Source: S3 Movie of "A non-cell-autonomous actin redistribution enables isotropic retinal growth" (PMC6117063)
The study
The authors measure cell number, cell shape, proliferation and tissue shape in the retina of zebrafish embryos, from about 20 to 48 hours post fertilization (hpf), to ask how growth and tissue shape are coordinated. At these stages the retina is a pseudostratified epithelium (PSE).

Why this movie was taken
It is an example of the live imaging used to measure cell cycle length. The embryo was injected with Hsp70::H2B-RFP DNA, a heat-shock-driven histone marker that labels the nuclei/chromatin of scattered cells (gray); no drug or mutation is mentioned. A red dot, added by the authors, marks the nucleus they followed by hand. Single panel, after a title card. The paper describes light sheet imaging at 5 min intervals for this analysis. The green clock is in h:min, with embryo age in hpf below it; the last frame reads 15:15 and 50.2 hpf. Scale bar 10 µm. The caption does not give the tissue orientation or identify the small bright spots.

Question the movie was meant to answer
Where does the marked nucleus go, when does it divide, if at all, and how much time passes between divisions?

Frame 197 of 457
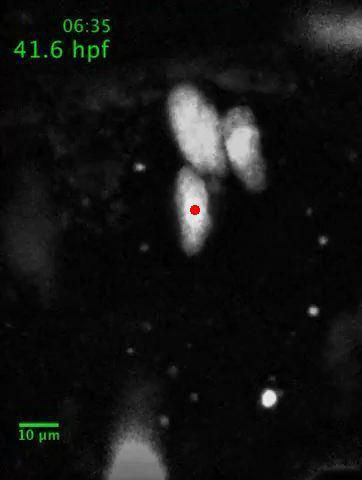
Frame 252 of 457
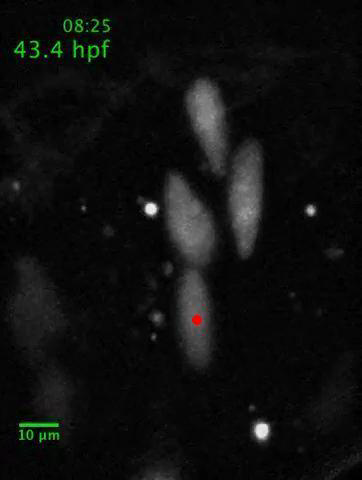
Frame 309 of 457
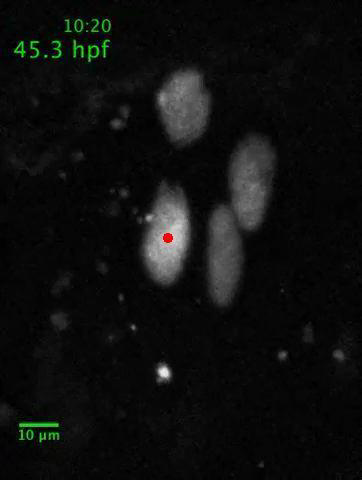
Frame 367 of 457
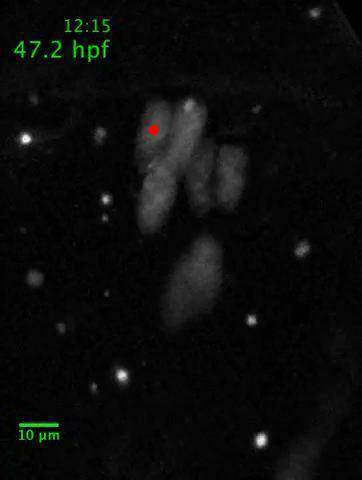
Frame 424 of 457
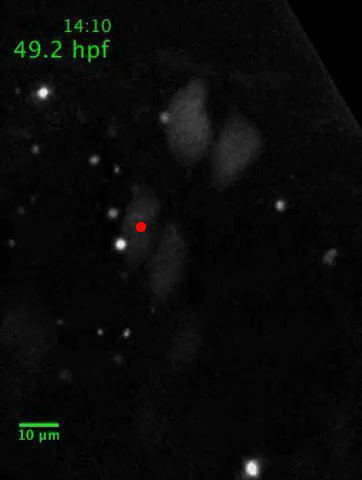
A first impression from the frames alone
Labelled nuclei converge on the apical side together within about 25 minutes. Seen: at 10:25 the apical nucleus shows a ring of chromatin, while the marked nucleus and two neighbours lie deeper. By 10:50 every followed nucleus is crowded in one apical band. The notes put the rises at about 32 µm for the marked nucleus and about 13 and 27 µm for the neighbours. Known: G2 apical migration is usually treated as autonomous to each cell. Inference: related cells may share cycle timing, or one cell rounding and vacating depth may help draw or release its neighbours apically. Field shift or a change of imaged depth could supply part of the common movement.

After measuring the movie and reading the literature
Related retinal nuclei rise together before dividing
In one family of labelled cells in a fish retina, three nuclei rose to the outer surface within about 25 minutes to join a fourth already there; one of the four was clearly seen to divide and the other three looked as if they were dividing, as expected for cells born within about half an hour of each other.

The decisive tests cannot be run here: there is no cell cycle reporter, no depth information and no labelled neighbour outside G2. What follows explains one clone in one movie by timing and appearance.

Between 10:20 and 10:50 the labelled nuclei gather at the apical side. Three of four rise, by about 36, 34 and 15 µm; the fourth is already apical (late positions by eye). A uniform image shift is unlikely, since some particles stay still while the marked nucleus moves 107 px. But registration was weak and one deep particle rises about 14 µm as well, so a local tissue movement may add to the smallest rise.

The likely reason lies five hours earlier. One mother divides at 05:25 and the labelled cell beside it by about 05:50, giving two sister pairs born about 25 minutes apart. With a mean cycle of 5.3 h, all four should enter mitosis again around 10:45-11:10. One of the four clearly does, with a chromatin ring, a plate and a daughter by 10:40. The other three round up or become lumpy between 10:50 and 11:10. Later I count seven nuclei, not eight, so the fourth division is not shown. My texture measure rose in the right pair but also scored high before mitosis when nuclei overlapped, so it does not decide the matter.

The idea that a rounding cell pulls or releases its neighbours is not needed, and not excluded. The marked nucleus was rising slowly from 08:40. In the earlier round, the neighbour lay deeper while the first mother rounded, but then rose as she divided, which fits either her influence or its own approaching mitosis, about twenty minutes later.

Both parts of the preferred account are published. Norden and colleagues describe persistent apical runs in G2. He and colleagues, the nearest paper, report highly correlated cycle times in sister progenitors of the zebrafish retina. Azizi and colleagues found no correlation between the speeds of neighbouring nuclei. In mouse telencephalon, by contrast, neighbours are described as asynchronous. The source paper plots cycle lengths (Fig 3E, S4 Fig C) and mitosis length (S2 Fig B), and the parts I read do not discuss synchrony within a clone. The two other movies opened could not test it.

Verdict: the rise is real for three of four nuclei, the cause is inferred, and the likeliest cause is known biology. Low interest.

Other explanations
1. A rounding cell draws or releases neighbours (about 4%). For: M runs fastest at 10:25-10:40, while T is in mitosis; in the earlier round the neighbour rises (y 165 to 128, 05:25-05:30) just as the first mother divides. Against: M was already rising from 08:40; in the earlier round that neighbour first lay deeper (y 148 to 186 at 05:05, then 165-175) while the mother rounded; all three risers look mitotic soon after arrival; Azizi et al. found no neighbour speed correlation. No labelled non-G2 nucleus was present, so it is not excluded.
2. Local tissue shift or drift supplying most of the rise (about 5%). For: a deep particle rises about 14 µm, and registration is weak. Against: other particles stay put, and the rises differ (36, 34, 15, about 0 µm). It may still add to Rr.
3. Change of imaged depth (about 3%). Against: nuclei are followed without a jump and then look mitotic. Untested in z.
4. Chance timing of unrelated cells. Sister status within each pair is seen; kinship between the pairs is open. If the pairs are unrelated, the cross-pair timing is coincidence, but the G2 account of each rise stands.

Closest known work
Nearest: PMC3485567 (He et al. 2012, opened, passages): zebrafish retina live imaging, sister progenitors have highly correlated cycle times. Same tissue and synchrony; differs in reporting division times, not nuclear position. What is left as new is only this one example of the joint rise, which follows from synchrony plus G2 migration.
PMC2791877 (Norden et al. 2009, opened, passages): brief persistent apical runs in G2, same motion in single nuclei.
PMC7538155 (Azizi et al. 2020, opened, passages): no speed correlation between neighbouring retinal nuclei.
PMC11659106 (2024, opened, passages): mouse telencephalon, mitoses randomly placed, neighbours asynchronous; all cells, not one clone.
PMC5931692 (2018, opened, passages): mitotic cell and neighbours push daughters basally; not apical motion.

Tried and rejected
Wide-range background registration followed nuclear halos; replaced by a wider mask with an injected-shift control. Automatic segmentation merges the apical cluster, so late positions and counts are by eye. Texture as a mitosis test: rejected as proof because an overlapped pre-mitotic frame scores as high. A recount on contrast-normalised crops did not resolve an eighth nucleus or the segregation frames of M, Rl and Rr. S2 and S6 could not serve as repeats.

